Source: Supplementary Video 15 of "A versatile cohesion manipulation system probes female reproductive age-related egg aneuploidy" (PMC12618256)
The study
The authors engineered mice in which REC8, a meiotic cohesin subunit that helps hold sister chromatids together, carries an FKBP12(F36V)-mClover3 tag. The drug dTAG-13 targets the tagged REC8 for degradation. They film chromosomes in live eggs and test how REC8 and other factors affect them.

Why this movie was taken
It is one of four conditions combining DMSO or dTAG-13 with control IgG or CENP-A antibody TRIM-Away (antibody-based protein degradation through TRIM21). This egg had dTAG-13 plus control IgG, so REC8 is targeted but the centromere protein CENP-A is not. It is a metaphase II-arrested, TRIM21-expressing REC8-FKBP12(F36V)-mClover3 mouse egg, exposed to dTAG-13 before injection and during filming. Grey is H2B-mScarlet, marking chromatin; REC8 is not shown. Single panel. Confocal stacks about 40 µm deep, 1.5 µm between sections, every 6 min; clock 0 to 240 min, with 0 the start of imaging. Scale bar 10 µm.

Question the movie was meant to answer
What happens to the arrangement of the chromatids over time when REC8 is targeted and CENP-A is left alone?

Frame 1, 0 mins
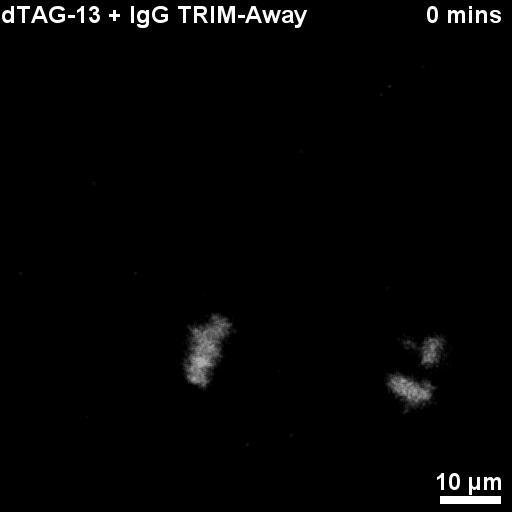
This mouse egg is arrested at metaphase II, with its chromosomes held on a spindle that is not labelled here. Each chromosome is a pair of sister chromatids joined by REC8 cohesin, which by this stage persists mainly around the centromeres. Kinetochores built on CENP-A chromatin attach the sisters to microtubules from opposite poles. Cohesion resists the pull, and that tension stabilises attachment and keeps chromosomes at the equator. Normally, fertilisation triggers separase to cleave REC8 and release the sisters. Here dTAG-13 should instead send tagged REC8 for degradation while the egg's cell-cycle arrest persists; control IgG leaves CENP-A, and so presumably the kinetochores, in place. The test is whether unpaired chromatids can hold their positions while microtubules still pull on them.

At 0 min the egg's chromatin still forms one compact plate, about 12 µm long and 5 µm thick, as H2B-mScarlet shows. Its edges are uneven and one end juts out, but no chromatids have clearly left it. REC8 loss may therefore be incomplete, or sisters may have only just come apart; H2B cannot tell these from intact pairs. The separate chromatin masses some 30 µm away are probably the first polar body's discarded chromosomes.

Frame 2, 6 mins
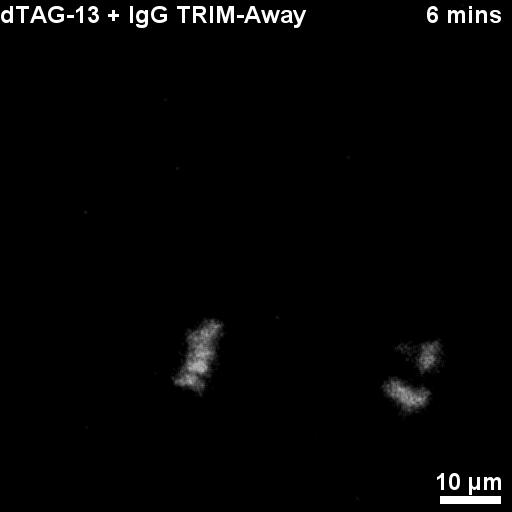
The plate mostly holds, but chromatin at one end is beginning to leave the line. At the end opposite the earlier protrusion, a small lobe of H2B-mScarlet signal now reaches 1–2 µm out from the plate's side, away from the presumed polar body, with a shallow notch behind it. The lobe points roughly across the plate, which is the direction of the spindle axis if the spindle lies at right angles to it. One or a few chromatids may therefore be moving poleward, as expected where a sister no longer opposes the kinetochore pull. An intact chromosome wobbling at the plate edge, or a slight tilt of the plate, could look the same, so this is only a hint of lost cohesion.

The plate keeps its length of about 12 µm and has not split into two sets, so there is no coordinated, anaphase-like separation. The egg chromatin and polar body masses shift together by about 1 µm, which is probably drift of the whole egg rather than spindle movement.

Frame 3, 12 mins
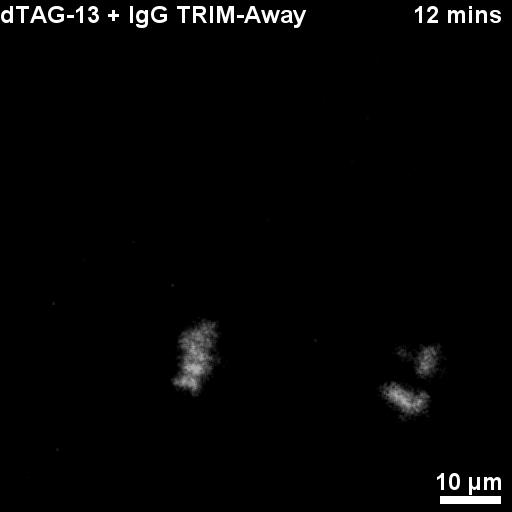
The chromatin still holds together as a single plate, and its packing has not clearly loosened. The half of the plate farther from the earlier lobe is about 5 µm across again, after narrowing to about 4.5 µm at 6 min, so the chromatids there have only regained the spread they had at 0 min. The area covered by H2B-mScarlet also matches the start, and plate length stays near 12 µm. Small chromosome movements along the spindle's probable axis could produce such a change. So could the plate's swing of about 6° since 6 min, its second in the same direction, and H2B cannot show whether sisters have separated.

The lobe seen at 6 min has not moved farther out, and the notch behind it is less distinct. That weakens the suggestion that chromatids there were starting a sustained poleward run. No chromatid has clearly detached, so whatever cohesion has been lost, the plate has not yet fallen apart.

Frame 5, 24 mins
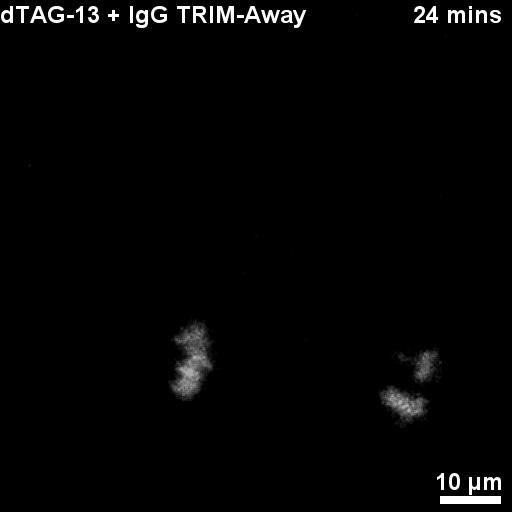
The chromatin is losing the even line of a metaphase plate, though the chromosomes still travel as one body. In the half that had broadened by 12 min, chromatin now forms a distinct arm pointing away from the presumed polar body, set off from the other half by a notch about 2 µm deep. The notch appears by 18 min and deepens by 24 min, so it is more than a single-frame wobble. Near mid-plate, chromatin bulges the opposite way, giving the mass a stepped outline.

Displacement toward both sides suggests that microtubules are shifting small groups of chromatids independently, as expected when cohesion is weakening. Intact chromosomes that are poorly aligned, or a plate twisting in depth, could look similar in H2B.

The lobe first seen at 6 min has merged into a rounded plate end, so it was not the start of a sustained poleward run. Plate length stays at 12–13 µm, with no clearly detached chromatids and no anaphase-like split into two sets.

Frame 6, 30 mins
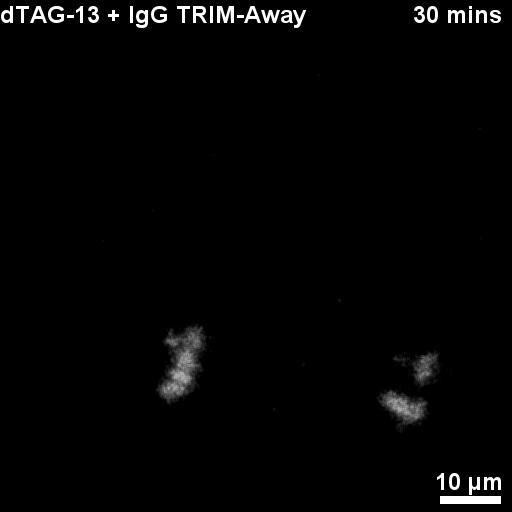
A small group of chromatids is probably starting to part from the rest of the plate. The arm pointing away from the presumed polar body now ends in a knob about 2 µm across, and a new cleft separates it from the plate's end, leaving only a narrow chromatin bridge. The knob sits about 1 µm farther from that end than at 24 min. Microtubules may be drawing out chromatids no longer balanced by their sisters, although a poorly aligned intact pair could look the same.

The remaining chromatin still moves as one body. It tilts by roughly 10°, and its centre shifts about 1.5 µm away from the polar body, which barely moves, so drift of the whole egg does not explain this. The spindle may be swinging, or chromatids may be sliding within it. The mid-plate bulge has largely flattened, which weakens the earlier case for lasting displacement toward both sides. Plate length stays near 13 µm, with no anaphase-like split.

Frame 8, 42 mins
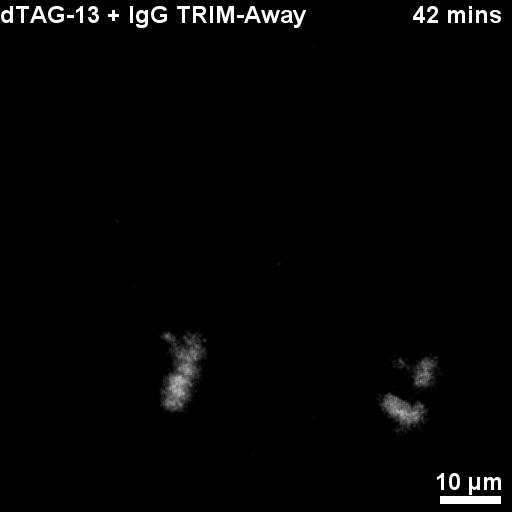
A small piece of chromatin, perhaps one or a few chromatids, is now almost separate from the plate, but it is not running to the pole. By 36 min the knob has lost nearly all visible connection to the plate, its centre moving from about 3.5 to 4 µm from the midline. At 42 min it remains roughly that far out, with a thin bridge of H2B-mScarlet signal visible again. At 36 min it carries only about 2.5% of the egg's chromatin signal. One of 40 chromatids would average 2.5% and an intact pair 5%, so a single chromatid fits best, although chromosomes differ in size and overlap in the plate hides some signal. Persistence over three frames therefore makes a local failure of sister cohesion plausible. The stalled movement suggests that microtubules still restrain it, or that chromatin still tethers it; a small misaligned intact pair remains possible.

Most chromatids stay in one plate, about 13 µm long, with no anaphase-like split. The half beside the knob looks dimmer and more ragged, while the other half is compact, so loosening may be uneven, though chromatin depth could also contribute. The plate keeps the tilt it took on by 30 min.

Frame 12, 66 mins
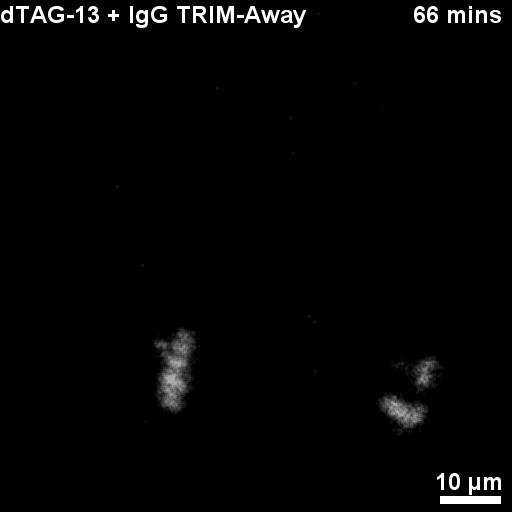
The plate still holds at 66 min, and the chromatin that had nearly parted from it is being drawn back. At 54 min the knob, nearly 4 µm from the plate's midline, is again almost cut off. A dim bridge rejoins it at 60 min, and by 66 min its centre sits about 3 µm out, joined at its base and lying alongside the plate rather than at its tip. The return does not exclude a lone chromatid. In other mouse eggs with partly degraded REC8, about 62% of misaligned chromatids went back to the equator within three hours (PMC9858517). Microtubules to the opposite pole or polar ejection forces could bring one back, and a misaligned intact pair could return too.

At 60 min, chromatin in the other half briefly projects to both sides of the plate, but these projections are gone by 66 min. They may be short chromosome excursions, and do not show that sisters have separated. Plate length stays near 13 µm, with no anaphase-like split. Any cohesion loss has therefore not yet dispersed the chromatids.

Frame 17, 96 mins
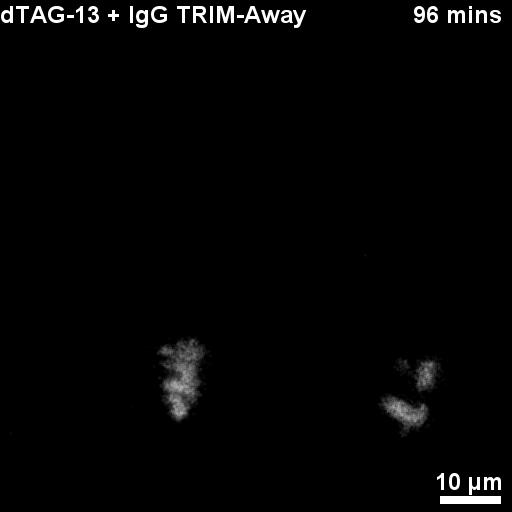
The loose chromatin makes its first clear break from the plate, then is drawn back. Between 66 and 78 min the knob's centre moves from about 3 to 7 µm from the plate's midline, leaving a dark gap. It covers most of that distance in the last 6 min, at nearly 0.5 µm/min. The gap then shrinks steadily at about 0.2 µm/min, and by 96 min the knob merges with the plate's ragged side. The polar body stays still, so the knob is truly travelling. The reunion seen at 66 min was therefore only a pause.

Moving out and back suggests changing microtubule attachments: a piece drawn toward one pole, then hauled or pushed back more slowly. Fully isolated, the knob holds about 3% of the egg's chromatin signal, nearer a single chromatid than an average pair. A lone chromatid, with no sister to provide stabilising tension, could behave this way. So could a small misaligned intact pair, and no matching sister appears on the opposite side.

By 96 min several blunt projections notch the side away from the polar body, so the plate is loosening more widely. The tilt of its ragged end toward the polar body at 78–84 min largely reverses, and its length stays near 13 µm with no anaphase-like split.

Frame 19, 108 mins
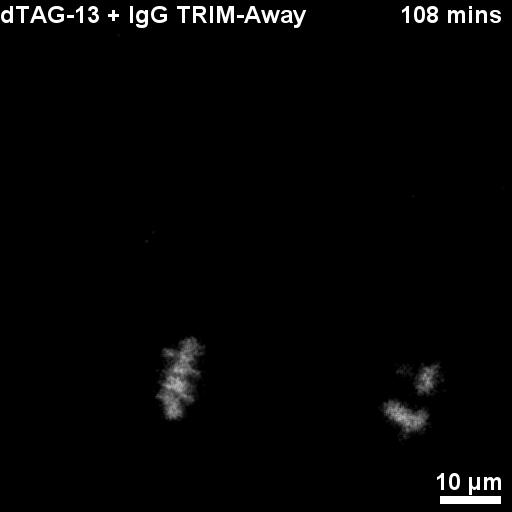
The plate stays together, but its chromatids are less evenly aligned, and the loosening now shows on both sides. At 102 min a slender arm of chromatin stands out from the ragged end, reaching about 5 µm from the plate's midline on the side away from the polar body. By 108 min it has drawn back to about 4 µm, still joined at its base. It is probably the chromatin that rejoined by 96 min, making another, smaller excursion.

By 108 min short projections also point toward the polar body, from mid-plate and from the half that had stayed compact. Small, independent pulls toward either pole would fit chromatids that have lost their sisters' counter-pull. Arms of intact chromosomes could look the same, and H2B cannot separate these.

The plate tilts back by roughly 10°, its ragged end toward the polar body, so the wobble continues. Its length of about 13 µm and the absence of two separating sets still argue against anaphase.

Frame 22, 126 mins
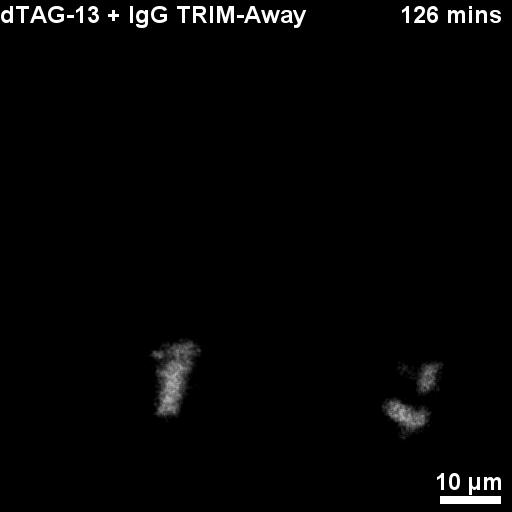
Most of the chromatin is realigning, so the loosening has not kept spreading. Between 108 and 120 min, the short projections from mid-plate and the more compact half draw back on both sides. By 126 min that part is a smooth-edged plate about 4–5 µm wide, narrower than the roughly 6 µm seen at 108 min. The 108 min projections were therefore mostly brief excursions, not the start of general scattering. Microtubule forces and any remaining cohesion could both be restoring alignment, and H2B cannot separate their contributions.

The ragged end remains the exception. A second projection beside the slender arm at 114 min is gone by 120 min, but the arm persists, its tip about 4 µm from the plate's midline and joined by a thin neck. By 126 min this end splays about 8 µm across, reaching toward both sides. Some chromatids there may have lost their sisters' counter-pull, although a few misaligned intact pairs would look similar. No two separating sets appear, so the egg shows no anaphase.

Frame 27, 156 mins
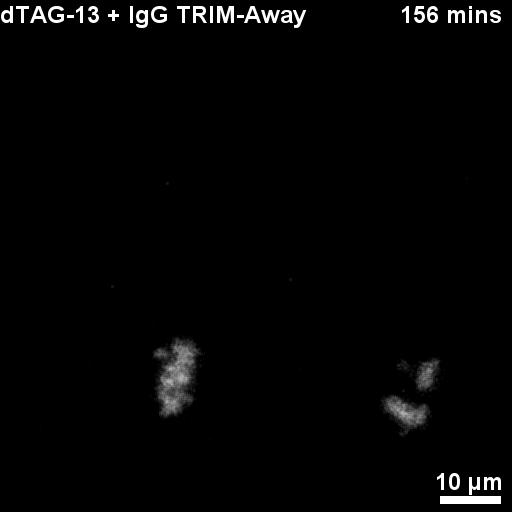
The egg's loose chromatin separates from the plate again and is drawn part-way back, while the main plate tightens and then loosens. By 138 min the splayed end has narrowed, and the knob's centre sits about 4.5 µm from the plate's midline across a clear gap. A thin bridge returns at 144 min, and at 150–156 min the knob is about 3.5 µm out, rejoined at its base. This second, smaller break again stops short of a poleward run, so microtubules probably hold the knob between competing forces. A lone chromatid or a misaligned intact pair could do this.

By 156 min the rest of the plate is again 5–6 µm wide, with uneven clumps and a short projection toward the polar body from the half that was smooth at 126 min. That realignment was therefore temporary. Repeated loosening of this kind is not specific to cohesion loss. In the companion egg given DMSO and control IgG, with REC8 not targeted, the plate also becomes ragged and spreads even wider over the same period. Here plate length stays near 13 µm, with no anaphase-like split.

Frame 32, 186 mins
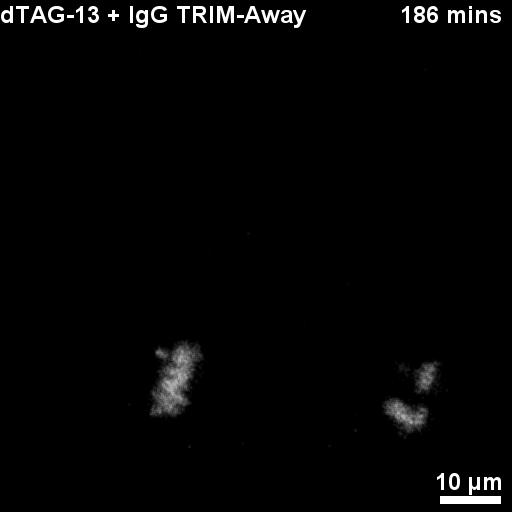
The loose chromatin makes a third clear trip away from the plate and is again recaptured, so its position keeps cycling. The knob merges with the plate's side at 162 min, its centre about 3 µm from the midline, then moves out across a clear gap to a little over 5 µm by 174 min. By 186 min it is back near 3.5 µm, with a thin bridge of H2B-mScarlet signal. Outward and return rates are alike on this trip, about 0.15 µm/min. Changing microtubule attachments or pushing by polar ejection forces could produce such reversals, in either a lone chromatid or a misaligned intact pair.

At 180 min a small spike points toward the polar body from the same plate end, as a sister pulled the other way might, but it is largely withdrawn by 186 min and cannot be identified as one.

The other end widens to about 6 µm at 174 min, puts out a small foot away from the polar body at 180 min, and is still broad and uneven at 186 min. The chromatids there stay loosely aligned rather than tightening again. Plate length stays near 13 µm, so local instability still has not become general scattering.

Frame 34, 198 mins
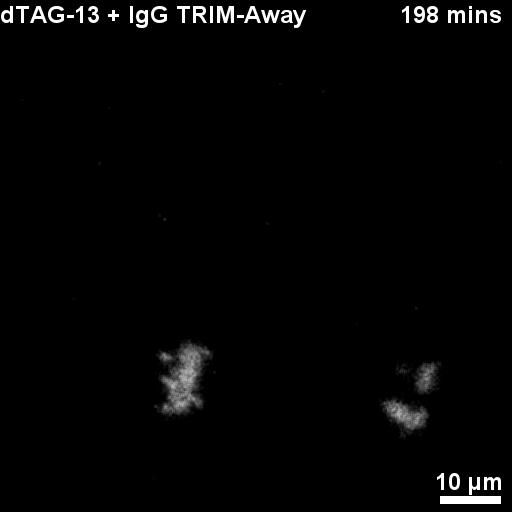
The egg's chromatids lose alignment over a larger part of the plate, and this time most of the change comes in a single 6 min step. At 192 min the plate is still fairly smooth and the knob is held about 4 µm from its midline by a thin bridge. By 198 min blunt projections have emerged from mid-plate, away from the polar body, and from both sides of the end farther from the knob, which splays to about 7 µm. A spike also points toward the polar body opposite the knob, where one appeared briefly at 180 min.

Displacement toward both sides at each end is what partly separated sisters pulled by opposite poles would produce. Arms of intact, unevenly aligned chromosomes could look the same. The companion egg without REC8 targeting (DMSO and control IgG) shows similar two-sided projections, so they do not by themselves report lost cohesion.

The plate also swings by roughly 5° and shifts about 1 µm toward the still polar body. Its length remains near 12–13 µm, so the chromatids are loosened but not dispersed, and no anaphase-like split appears.

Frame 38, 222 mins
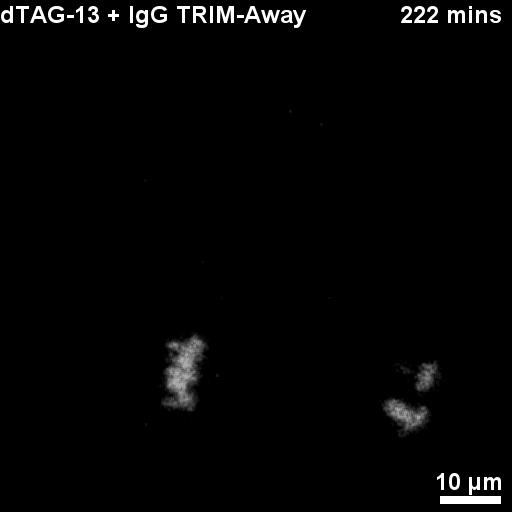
Most of the chromatids realign, so the broad loosening at 198 min was another reversible excursion. At 204 min the plate is still ragged: the knob's centre lies about 4 µm from the midline, nearly cut off but for a faint trace of H2B-mScarlet signal, while the spike opposite it still points toward the polar body. By 210 min the spike has gone and the far end has narrowed from about 7 to 5 µm. The knob is pulled back, and by 216 min it has merged into a fairly smooth plate. Simultaneous retraction on both sides suggests that microtubules, perhaps with residual cohesion, still balance forces across the plate. It also weakens the case that the spike and knob were sisters being drawn permanently apart.

By 222 min the knob re-emerges about 3 µm out, joined at its base, and a small foot projects the same way from the other end. This repeated instability would fit weakened cohesion or misaligned intact pairs. Length stays near 12–13 µm, without an anaphase-like split.

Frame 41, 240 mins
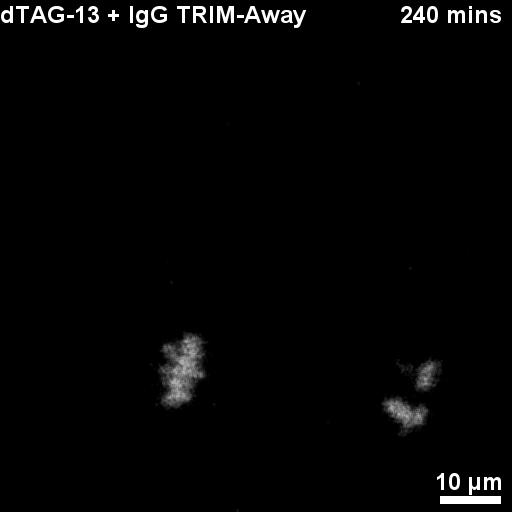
The egg's chromatids tighten into an even plate once more, then loosen again, so the cycling continues to the end of filming. By 228 min the knob and the foot at the opposite end have both drawn in, leaving a fairly smooth plate about 5 µm wide. Chromatin bulges out again on the side away from the polar body by 234 min. By 240 min the knob stands about 3.5 µm from the midline, joined at its base, and mid-plate has broadened to about 6–7 µm with blunt projections on both sides.

Over four hours, individual pieces have repeatedly left the line and returned, but the plate has stayed 12–14 µm long without an anaphase-like split. Such cycling is not proof of weakened cohesion: the companion DMSO and IgG egg, with REC8 not targeted, loosens at least as widely. Nor does an intact plate prove that sisters are still joined. In other eggs with partial REC8 loss, most separated chromatids stayed near the equator (PMC9858517). The companion egg given dTAG-13 plus CENP-A TRIM-Away instead sends several chromatin bodies far to both sides, where some remain. Intact CENP-A may therefore help hold chromatids together here, though residual REC8 or variation between eggs could also explain the difference.

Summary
In a metaphase II egg, REC8 cohesin around centromeres holds sister chromatids together while microtubules pull them toward opposite poles; the resulting tension keeps chromosomes at the equator. This egg began with a compact plate about 12 µm long and 5 µm thick (0 min). From 24–30 min one end loosened, and a small piece of chromatin, the knob, partly separated on the side away from the presumed polar body. It was nearly cut off at 36 and 54 min, reached about 7 µm from the plate's midline at 78 min, then merged back by 96 min. Smaller trips followed, with clear gaps at 138 and 174 min and a near-separation at 204 min. The rest of the plate also loosened, notably at 108 and 198 min, and realigned by 126, 216 and 228 min. At 240 min it was broad and uneven again. Changing microtubule attachments probably drove these reversals. The plate wobbled but stayed 12–14 µm long, without general scattering or an anaphase-like split.

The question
With REC8 targeted and CENP-A left alone, most chromatin stayed in one increasingly uneven plate, and a small piece left and returned instead of dispersing. The movie answers the question partly. It shows the overall arrangement clearly: compact at 0 min, knob at 30 min, knob fully detached at 78 min, ragged plate at 96 min, and a still-unified plate at 240 min. It does not show whether sisters separated, because H2B cannot distinguish closely packed chromatids from intact pairs and REC8 is not shown. In the companion egg with dTAG-13 and CENP-A TRIM-Away, several bodies scatter to both sides, up to about 16 µm from the plate. Intact CENP-A may therefore have limited scattering here, but residual REC8 or egg-to-egg variation could too. The DMSO and IgG egg loosens at least as widely, so this egg alone cannot show that REC8 loss caused the instability.

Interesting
1. Loose chromatin repeatedly emerged from the same plate end, on the same side. When detached it held only about 2–4% of the egg's chromatin signal, near the 2.5% expected for one of 40 chromatids, so a lone chromatid is more likely than an average pair (5%). I am fairly confident about the recurrence, less so that it is always the same piece or that it lacks a sister. Tracking labelled kinetochores would settle both.

2. The knob's largest excursion was asymmetric: outward at nearly 0.5 µm/min, back at about 0.2 µm/min. A later trip was slower and even, about 0.15 µm/min each way. A lone chromatid may be held by microtubules from both poles (merotelic attachment) or pushed back by polar ejection forces. Realignment of about 62% of misaligned chromatids has been reported in eggs with partial REC8 loss (PMC9858517). I am confident about the reversals but not the mechanism. Imaging microtubules with kinetochores, and inhibiting chromokinesins or Aurora kinases, could separate these.

3. Loosening and recovery also occur without dTAG-13. In the paper's DMSO egg (Video 5), a chromatin body leaves the plate for about 45 min and returns, and in the DMSO and IgG egg the plate spreads to 8–9 µm. Reversible excursions may thus be common in arrested eggs, with REC8 loss changing how often pieces fail to return. My confidence is moderate, with one egg per condition. Counting persistent and reversible excursions in many eggs per condition would test this.

